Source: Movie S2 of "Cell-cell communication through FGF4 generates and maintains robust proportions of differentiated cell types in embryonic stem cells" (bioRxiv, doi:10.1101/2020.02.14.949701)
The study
The authors use mouse embryonic stem cells with a doxycycline-inducible GATA4-mCherry transgene to study differentiation into epiblast-like and primitive endoderm-like cells, and the part played by FGF4 signalling between cells.

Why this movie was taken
It is one of a set following Gata6 reporter cells in different conditions. Here the cells (functional Fgf4 gene) got a 6 h doxycycline pulse; 16 h after its end they were trypsinised, flow sorted for reporter expression, and reseeded in N2B27 medium without added FGF4 or inhibitor. The reporter is VNP, a short-lived nuclear Venus expressed from the Gata6 locus; all nuclei carry H2B-Cerulean. The movie legend gives no colour key; magenta is probably VNP and cyan H2B-Cerulean. Single panel, widefield, 40x objective, one frame every 10 min. Filming began within 2 h of sorting; the printed clock (apparently h:min) runs from 00:00 to 09:50. No scale bar.

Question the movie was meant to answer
What happens, if anything, to Gata6 reporter expression in individual cells after reporter-positive cells are isolated and cultured in this medium?

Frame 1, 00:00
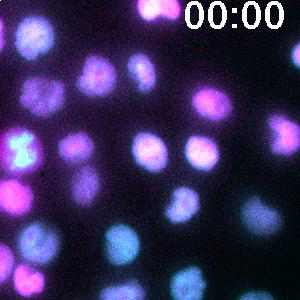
These mouse embryonic stem cells are choosing between two identities, primitive endoderm-like (Gata6 on) and epiblast-like (Gata6 off). The doxycycline pulse supplied GATA4-mCherry, which switches on endogenous Gata6; sixteen hours later, the inducer has probably largely decayed, so Gata6 must be sustained by the cells' own circuit. In related embryo and stem-cell work, FGF/ERK signalling supports that circuit, and epiblast-like cells are the main FGF4 source. Sorting removed those neighbours, and trypsin disrupted contacts and probably local ligand. The experiment asks whether isolated Gata6-positive cells hold their state or some revert. VNP is short-lived, so its level follows recent Gata6 expression.

The cells now sit mostly as separate nuclei, not yet a compact colony, and already differ widely. VNP is strong relative to H2B-Cerulean in several nuclei, especially along the left edge and at the top, intermediate in many, and weak in a few toward the bottom. Those weak cells may have lost reporter since sorting, or entered near the gate's lower limit; one frame cannot say. One cell at the left edge appears to be in mitosis: its H2B is condensed into two bright, close masses while VNP spreads around them, as expected after nuclear envelope breakdown.

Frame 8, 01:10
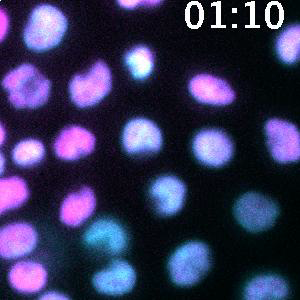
Gata6 expression is beginning to diverge between cells rather than falling everywhere. VNP drops relative to H2B-Cerulean in the two neighbouring nuclei near the centre and in the one at the right edge. Because VNP is short-lived, a loss within about an hour probably reflects reduced Gata6 transcription. Cells toward the left remain strongly positive; two there look brighter, but much of that gain came abruptly as they sharpened into focus, so it is not clear induction. The weak cells toward the bottom stay weak.

The cells are also cycling, so sorting has not stopped proliferation. The mitotic cell at the left edge separated its chromosomes by 00:20, and the daughter still in view now has a small nucleus that has regained VNP, consistent with re-import of existing reporter. A VNP-weaker cell at lower left condensed its chromatin, formed a plate by 00:50, then left the focal plane, its division unseen. The small upper-central nucleus has become compact and H2B-bright, either entering mitosis or dying.

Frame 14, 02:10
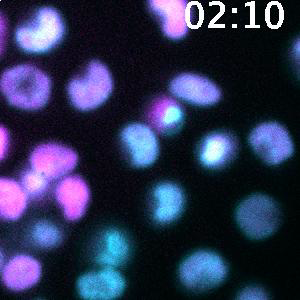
The cells are diverging further: Gata6 output is falling in more of them while a VNP-high group at the left holds. The elongated upper-right nucleus, strongly positive at 01:10, steps down steadily to intermediate VNP relative to H2B; the central nuclei and the lower pair also shift toward H2B. Such gradual loss without division fits VNP turnover outpacing new synthesis, probably because the Gata6 circuit is weakening without enough FGF/ERK input. The left-hand cells instead stay bright and crawl into a close cluster, restoring proximity; whether contact helps sustain Gata6 is untested here.

The compact upper-central cell releases VNP around condensed chromatin by 01:20, then migrates or is carried between two neighbours. Its chromatin stays one smooth, off-centre mass through 02:10, so death now seems likelier than normal mitosis, though arrest is possible. A weak cell at the lower right condenses at 01:20–01:30, probably dividing out of view. The nucleus right of centre has become compact and H2B-bright, possibly entering mitosis.

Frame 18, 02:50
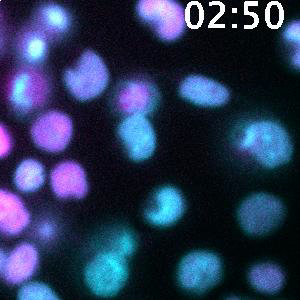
Gata6 output is now falling even in the strongest cells. In the left-hand group, the upper and right-hand nuclei lose VNP stepwise from 02:10 to 02:50 without dividing, and the small cell between them shifts toward H2B. The elongated upper-right nucleus and the central one keep declining; in the upper-right one VNP has been halving roughly every 70 minutes while H2B stays level, so this is reporter loss and not fading of the image. High VNP in the left group only delayed the fall, and those cells have moved apart again. Staggered decline fits cells starting with different Gata6 levels, with the supporting circuit probably weakening in most of them.

Proliferation continues at both ends of the range. The upper-left cell forms a metaphase plate at 02:30, with VNP released around it, and separates its chromosomes by 02:40; the cell below it has condensed chromatin and dispersed VNP by 02:50. A VNP-weak cell near the bottom condenses from 02:20 and forms a compact H2B plate at 02:30, then blurs.

The upper-central cell loses focus but stays between the same two neighbours, VNP still displaced beside its H2B and no daughters visible, which favours death or arrest. The right-of-centre cell condenses beside its neighbour and blurs, its fate unresolved.

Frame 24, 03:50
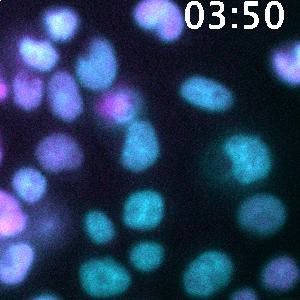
Loss of Gata6 output is now the common course, and it does not need division. Two of the strongest left-hand nuclei fade from VNP-rich to intermediate in small steps over the hour, while cells already lower, such as the right-of-centre and bottom nuclei, move close to H2B alone. Typical nuclear VNP is now about half its starting level with H2B unchanged, so existing VNP is being degraded faster than it is made. A few cells, at the top and left edges, remain higher, though they too are slipping.

One cell goes the other way. The nucleus at the upper-right edge had lost VNP until about 03:00, but its VNP relative to H2B has since risen by about half without dividing. It is still partly outside the field, so this is a first hint of renewed Gata6 transcription.

Division does not in itself switch the reporter off. The upper-left daughters decondense with matching, intermediate VNP, and the cell below condenses to a compact plate at 03:00, after which a small nucleus there contains VNP again by 03:20. Two small nuclei near the bottom, both VNP-weak, appear where the weak cell condensed at 02:30 and are probably its daughters.

In upper centre, the cell with VNP displaced beside its H2B stays unchanged all hour, far too long for a normal mitosis, so it is probably dying or arrested.

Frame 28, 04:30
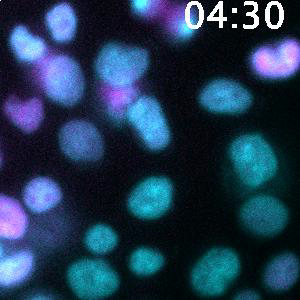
Gata6 output keeps draining from most cells, but one is now clearly regaining it. The rounded nucleus left of centre loses VNP in small steps through the last 40 minutes, and the two near the lower-right edge shift further toward H2B alone. The bottom cells, already close to H2B alone, barely change. By contrast, the upper-right edge nucleus moves fully into view still in interphase, its VNP rising at every step while H2B stays nearly level; VNP relative to H2B is now almost twice what it was at 03:00. Because VNP is short-lived and the cell has not divided, renewed Gata6 transcription is the likeliest cause. A falling reporter is therefore not always an irreversible loss of the Gata6 state.

High reporter does not exclude division. The VNP-rich cell at the top condenses its chromatin by 04:10, aligns it as a plate by 04:20 with VNP released around it, and by 04:30 has separated two chromosome masses with VNP between them. Whether its daughters restore nuclear VNP is the next test. The earlier upper-left daughters remain intermediate and still resemble each other, though both have begun to slip.

The upper-centre cell with displaced VNP has now held that state for three hours, blurred beside faint H2B, strengthening death or arrest over division.

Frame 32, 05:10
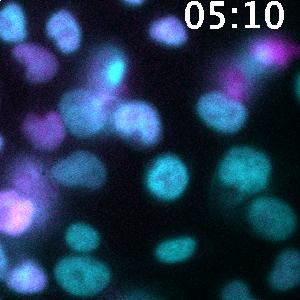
Cells are entering mitosis at every Gata6 level, while reporter loss continues in some non-dividing cells. The upper-right cell goes on gaining VNP until 04:50, then condenses its chromatin and by 05:00 has released VNP around it; it has therefore rebuilt its reporter before dividing. By 05:10 VNP flanks blurred H2B, probably chromosome separation out of focus. A reporter-low cell near the bottom forms a compact H2B plate at 04:50 with almost no VNP around it, then leaves view. The one daughter of the top cell still followed regains nuclear VNP, at an intermediate level, so division redistributed reporter without abolishing it.

The rounded nucleus left of centre keeps losing VNP without dividing. The nucleus above it also falls, though its abrupt drop at 04:40 partly reflects separation from an overlapping VNP-rich cell. Decline is not universal: two left-hand cells stay VNP-rich, and the central elongated nucleus gains VNP modestly before it divides, perhaps helped by overlap.

The lobed upper-centre nucleus enters mitosis by 05:00. The displaced VNP below it stays put because it belongs to another cell, probably the one that condensed at 01:20 and never produced visible daughters.

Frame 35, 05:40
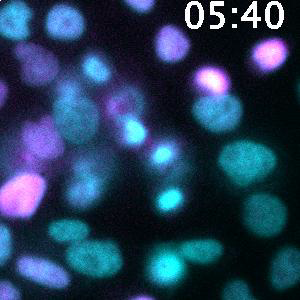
Division is passing on each cell's Gata6 reporter level, and a few cells are raising theirs. The VNP-rich upper-right cell has completed chromosome separation, and by 05:40 both compact daughter nuclei are strongly VNP-positive. Re-import into small nuclei explains much of this brightness, but their mother was already gaining VNP before mitosis, so continued transcription is plausible. The left-hand VNP-rich cell, which had slipped until about 05:00, is brightening again without dividing, and the surviving daughter of the top cell shows slightly more VNP relative to H2B at each step.

Two adjacent central cells show that output and proliferation are separate. Both go from interphase nuclei at 05:10 to metaphase plates at 05:20, but VNP surrounds the upper plate and is almost absent around the lower one. The upper cell separates its chromosomes by 05:30 with VNP between them; the lower probably divides too, though one daughter is blurred or overlapped. VNP-low interphase cells at lower right stay low.

A VNP-low body near the bottom appears as a small H2B ring, then a wide faint ring, then a compact bright ball. Such swings fit one rounded, condensed nucleus moving through the focal plane, so mitosis and death are both possible.

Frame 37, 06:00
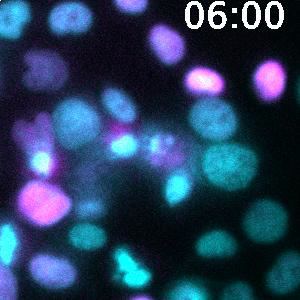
Gata6 output stays divided between cells while the population keeps cycling. The two upper-right sisters enlarge as their chromatin decondenses, both still VNP-rich, with more VNP relative to H2B than their mother had just before mitosis. Re-import alone should not exceed the mother's level, so this pair is probably still transcribing Gata6. The left-hand VNP-rich cell also keeps its recovered level, and the isolated daughter of the top cell goes on gaining slowly, all without dividing.

Reporter-low cells enter mitosis alongside them. The large VNP-low nucleus at lower left, still in interphase at 05:50, is by 06:00 a dense, irregular H2B mass with almost no VNP around it, probably prometaphase. A left-edge cell has formed a plate-like H2B mass with faint VNP nearby.

Not every cell looks healthy: in the centre, H2B breaks into several small bodies beside diffuse VNP, suggesting apoptotic fragmentation, although overlapping cells could contribute. A smooth H2B ball with VNP displaced beside it lies next to this, possibly the upper-centre cell that has looked that way for hours. Compact H2B above the bright left-hand cell, with VNP beside it, could be mitosis or death.

The bottom H2B body swells to a wide faint ring at 05:50 and then slips out of view, as a rounded nucleus drifting out of focus would.

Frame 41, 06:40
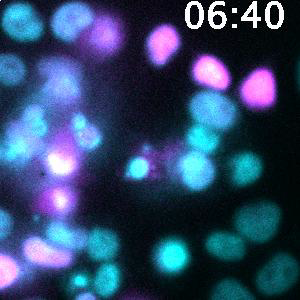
Gata6 recovery is spreading to more cells, while reporter-low cells stay low. The upper nucleus beside the bright sisters climbs from intermediate to strong VNP without dividing, its VNP rising by about half in 40 minutes while H2B stays level; it stays isolated, so overlap does not explain it. Two lower-left nuclei also gain, one partly overlapped. Renewed Gata6 transcription is the likeliest cause, possibly supported by FGF4 from reporter-low cells, though no ligand is visible. These cells had first lost reporter or sat at intermediate levels, so the fall was a dip for some lineages and a lasting loss for others. The upper-right sisters remain VNP-rich, strengthening the case for continued synthesis.

Low cells also breed true so far: the large right-of-centre nucleus condenses at 06:10, forms a plate by 06:20 and gives two VNP-low daughters by 06:40. The lower-left prometaphase cell likewise yields a VNP-low pair. The VNP-rich left-hand cell reaches metaphase at 06:20; two condensed, VNP-surrounded masses there are probably its daughters, though crowding leaves this uncertain.

In the centre, H2B collapses into a small smooth ball among fragments, strengthening the apoptosis reading.

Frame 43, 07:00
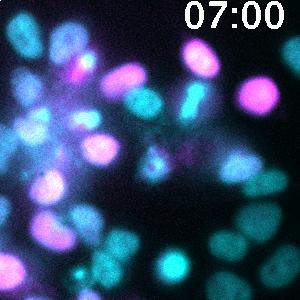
Gata6 output is pulling apart into high and low cells, with some intermediate ones still rising. The upper nucleus that had gained VNP stays VNP-rich while moving down beside a reporter-low cell, so 20 minutes of proximity has not visibly shifted either one. The lower-left nucleus, partly overlapped earlier, is gaining VNP as H2B stays similar. The upper-right sisters are still high well over an hour after dividing, which is hard to explain by re-import alone and favours continued Gata6 transcription. The lower-right cells remain low.

The two condensed left-hand masses were probably daughters of the VNP-rich cell, as suspected: by 06:50 both are rounded nuclei with VNP back inside, and they then move apart. Below one bright sister, the elongated cell that had lost most of its VNP by 04:00 goes from a grainy nucleus at 06:50 to a metaphase plate at 07:00, with only faint VNP spread around it.

The central H2B keeps rearranging into irregular pieces, supporting apoptosis. The bottom H2B-bright body remains one smooth, rounded ball; it has shown no plate or daughters since it was first seen at 05:20, so death or mitotic arrest now fits better than a normal division. At upper left, a compact H2B body lies beside VNP, either mitosis or death.

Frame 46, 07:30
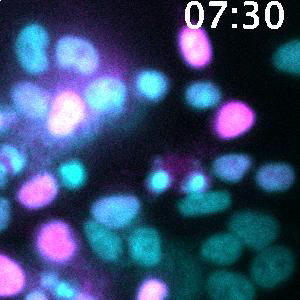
Gata6 output stays split between cells, and the formerly VNP-rich cell below the bright sister has now divided at a low level. Its metaphase plate separates into two compact H2B masses by 07:10, which round up by 07:30 with only low VNP, so re-import has not restored a high level. The upper-right sisters remain strongly VNP-positive nearby, probably through continued synthesis. At lower left, a nucleus that gained VNP while overlapped is now separate and still VNP-rich, confirming a real reporter gain, while lower-right cells stay low.

The VNP-rich upper cell moves over its neighbours, briefly brightening the large upper-left nucleus at 07:20, and is then lost in blur, so its disappearance is not evidence of Gata6 loss. The intermediate right-hand nucleus resolves into two without visible chromatin condensation, more likely overlapping cells than a division.

Death continues: central H2B goes from irregular pieces to two smooth balls beside granular, then faint VNP, and a low cell near the bottom left breaks into specks. The bottom rounded body shows as a ring again and then blurs away; two hours without a plate or daughters make normal mitosis unlikely, leaving death or arrest.

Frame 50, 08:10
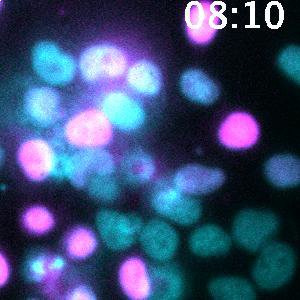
Gata6-high cells are still cycling, and a full division here leaves reporter output high. At lower left, the VNP-rich nucleus that recently gained reporter has condensed chromosomes by 07:40, with VNP released around them. By 07:50 two H2B masses have moved apart with VNP between them; by 08:10 both compact daughters are strongly VNP-positive. Recovery this fast is mainly re-import of existing protein, so only later frames can show whether they keep transcribing Gata6.

Sisters can part company. The large upper-left nucleus gains VNP stepwise without dividing, while the nucleus to its left, its sister from the 02:40 division, stays VNP-low. They matched at 03:50. Blur from an overlying VNP-rich cell lifts the background here, but the gain remains clear above it and the adjacent sister does not share it, so renewed Gata6 transcription in one sister is the likeliest cause. The two right-hand sisters that were low at 07:30 also gain relative to H2B, the left one more, though blur inflates it; in the right one VNP itself barely rises. The upper-right sisters stay high and the lower-right cells low.

Bright H2B bodies persist at lower left beside diffuse VNP without forming nuclei, supporting apoptosis.

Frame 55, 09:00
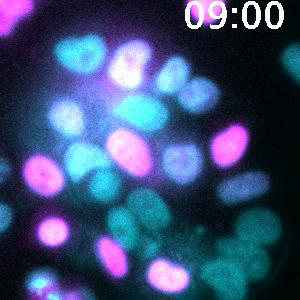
Gata6 output stays split between neighbouring cells. The test left open at 08:10 is partly met: of the two lower-left daughters, one leaves the field, but the other elongates and remains VNP-rich 70 minutes after its chromosomes separated. With a short-lived reporter, that favours continued synthesis over re-import alone. Another VNP-rich cell probably divides at the left edge: rounded with VNP spread through it at 08:20, it is followed at 08:40 by a compact, H2B-bright nucleus with VNP still outside it at 08:50, and by 09:00 most of the VNP is inside.

The large upper-left nucleus rises further while its sister beside it stays low, so two cells born together and touching now hold different states. The two right-hand sisters remain intermediate; the left one is now clear of its neighbour's blur, so its gain was at least partly real. Reporter-low cells stay low even where they sit close to high ones. One body near the bottom is condensed by 08:20, becomes ragged and then disperses into blur and specks by 08:50, so mitosis or death remains unresolved.

The two right-hand sisters close their gap and form a rounded edge with their neighbours. Typical spacing across the field does not shrink, so this is local contact and not compaction of the whole group.

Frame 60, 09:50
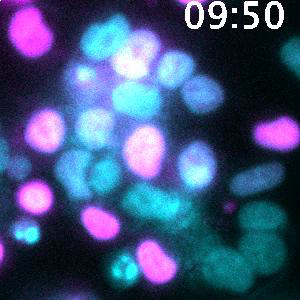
The culture ends with Gata6-high and Gata6-low cells side by side, and no followed cell clearly switches state during these 50 minutes. The elongated lower-left daughter rounds up and is still VNP-rich two hours after its chromosomes separated, which strongly favours continued Gata6 transcription. The rounded nucleus above it enlarges slightly and loses its halo of VNP, consistent with late re-import after division. The two upper-left sisters still differ sharply, one VNP-rich and one low, and the reporter-low cells at lower right stay low.

One of the VNP-high upper-right sisters crawls away to the right edge while others stay packed. Several of the highest cells lie around the margin, possibly through weaker adhesion or greater motility, but a strong one remains central.

Death continues: smooth H2B balls at lower left, one pair beside VNP, and a cluster near the bottom fit apoptotic fragments.

Thus sorted positives did not share one fate. Most lost reporter over the first four hours; some lineages then stayed low, while others recovered to high levels and held them through division. Roughly a quarter of the nuclei are now strong and about as many nearly negative, a mixture rebuilt from positive cells. Local FGF4 may drive the recovery, but this field alone cannot test that.

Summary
GATA4 from the doxycycline pulse switches on endogenous Gata6, which the cells' own circuit must then sustain; FGF/MAPK signalling sets how readily cells commit to that state [PMC4689219]. Short-lived VNP follows recent Gata6 expression. At 00:00 nearly all sorted cells were reporter-positive but unequal. VNP fell in some by 01:10 and in initially strong cells by 02:50, halving roughly every 70 to 110 minutes in followed non-dividing nuclei while H2B stayed steady. By 04:00 almost no fully visible nucleus was strong and about a third were nearly negative. Recovery began in single cells: an upper-right cell bottomed near 03:00 and had doubled its VNP relative to H2B by 04:50, before dividing; its daughters stayed high, one of them to 09:50. A left-hand cell recovered from about 05:00, an upper cell between 05:20 and 06:40, and a lower-left nucleus by 07:10. Other lineages, such as those at lower right, stayed low. Cells divided at every reporter level, and some died, leaving smooth or fragmented H2B bodies.

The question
Largely answered for this field. Reporter-positive cells did not hold one state: most lost reporter over four hours, then some lineages recovered while others stayed low, giving about a quarter strong and a similar share nearly negative by the end. The fractions then resemble those in the unsorted colony (Movie S1), where strong and low cells coexist throughout. The other sorted movies speak to the cause. With added FGF4 (S3) most nuclei stay strong from start to finish, so sorting and trypsin alone do not force the loss. With the MEK inhibitor (S4) VNP falls at a similar early pace but never recovers, and nearly all cells end negative. Loss is therefore best explained by missing FGF/ERK input, and recovery appears to need MEK. That the cells' own FGF4 provides it is likely but not shown here; the Fgf4 mutant would test it. Each condition is one small field, VNP saturates in the brightest nuclei, and cells crossed the edges, so the proportions are approximate.

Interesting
Without added ligand, VNP first fell about as fast as under MEK inhibition, as if the freshly sorted cells received almost no ERK input, and only later rebounded. One possibility is that the first cells to lose Gata6 begin making FGF4 and rescue neighbours that still have some; in the embryo, epiblast cells are an FGF4 source [PMC4689219]. I am confident of the dip and rebound, less of the source. An ERK sensor with an Fgf4 reporter would test the order of events.

Sisters can diverge. The upper-left pair born at 02:40 matched at 03:50, yet by 09:00 one was strong and the other low although they lay side by side. The upper-right pair and the pairs from low mothers at 06:40 stayed alike. Inheritance is therefore a bias, not a rule, and intermediate cells may be the ones still free to choose. My confidence is moderate from few pairs; tracking sisters against unrelated neighbours would test it.

At 09:50 several VNP-rich cells lie around the packed group, one having crawled away, while low cells cluster at lower right. Differences in adhesion or motility could begin to sort the two types. My confidence is low, as one high cell is central; more colonies with E-cadherin perturbation would test it.

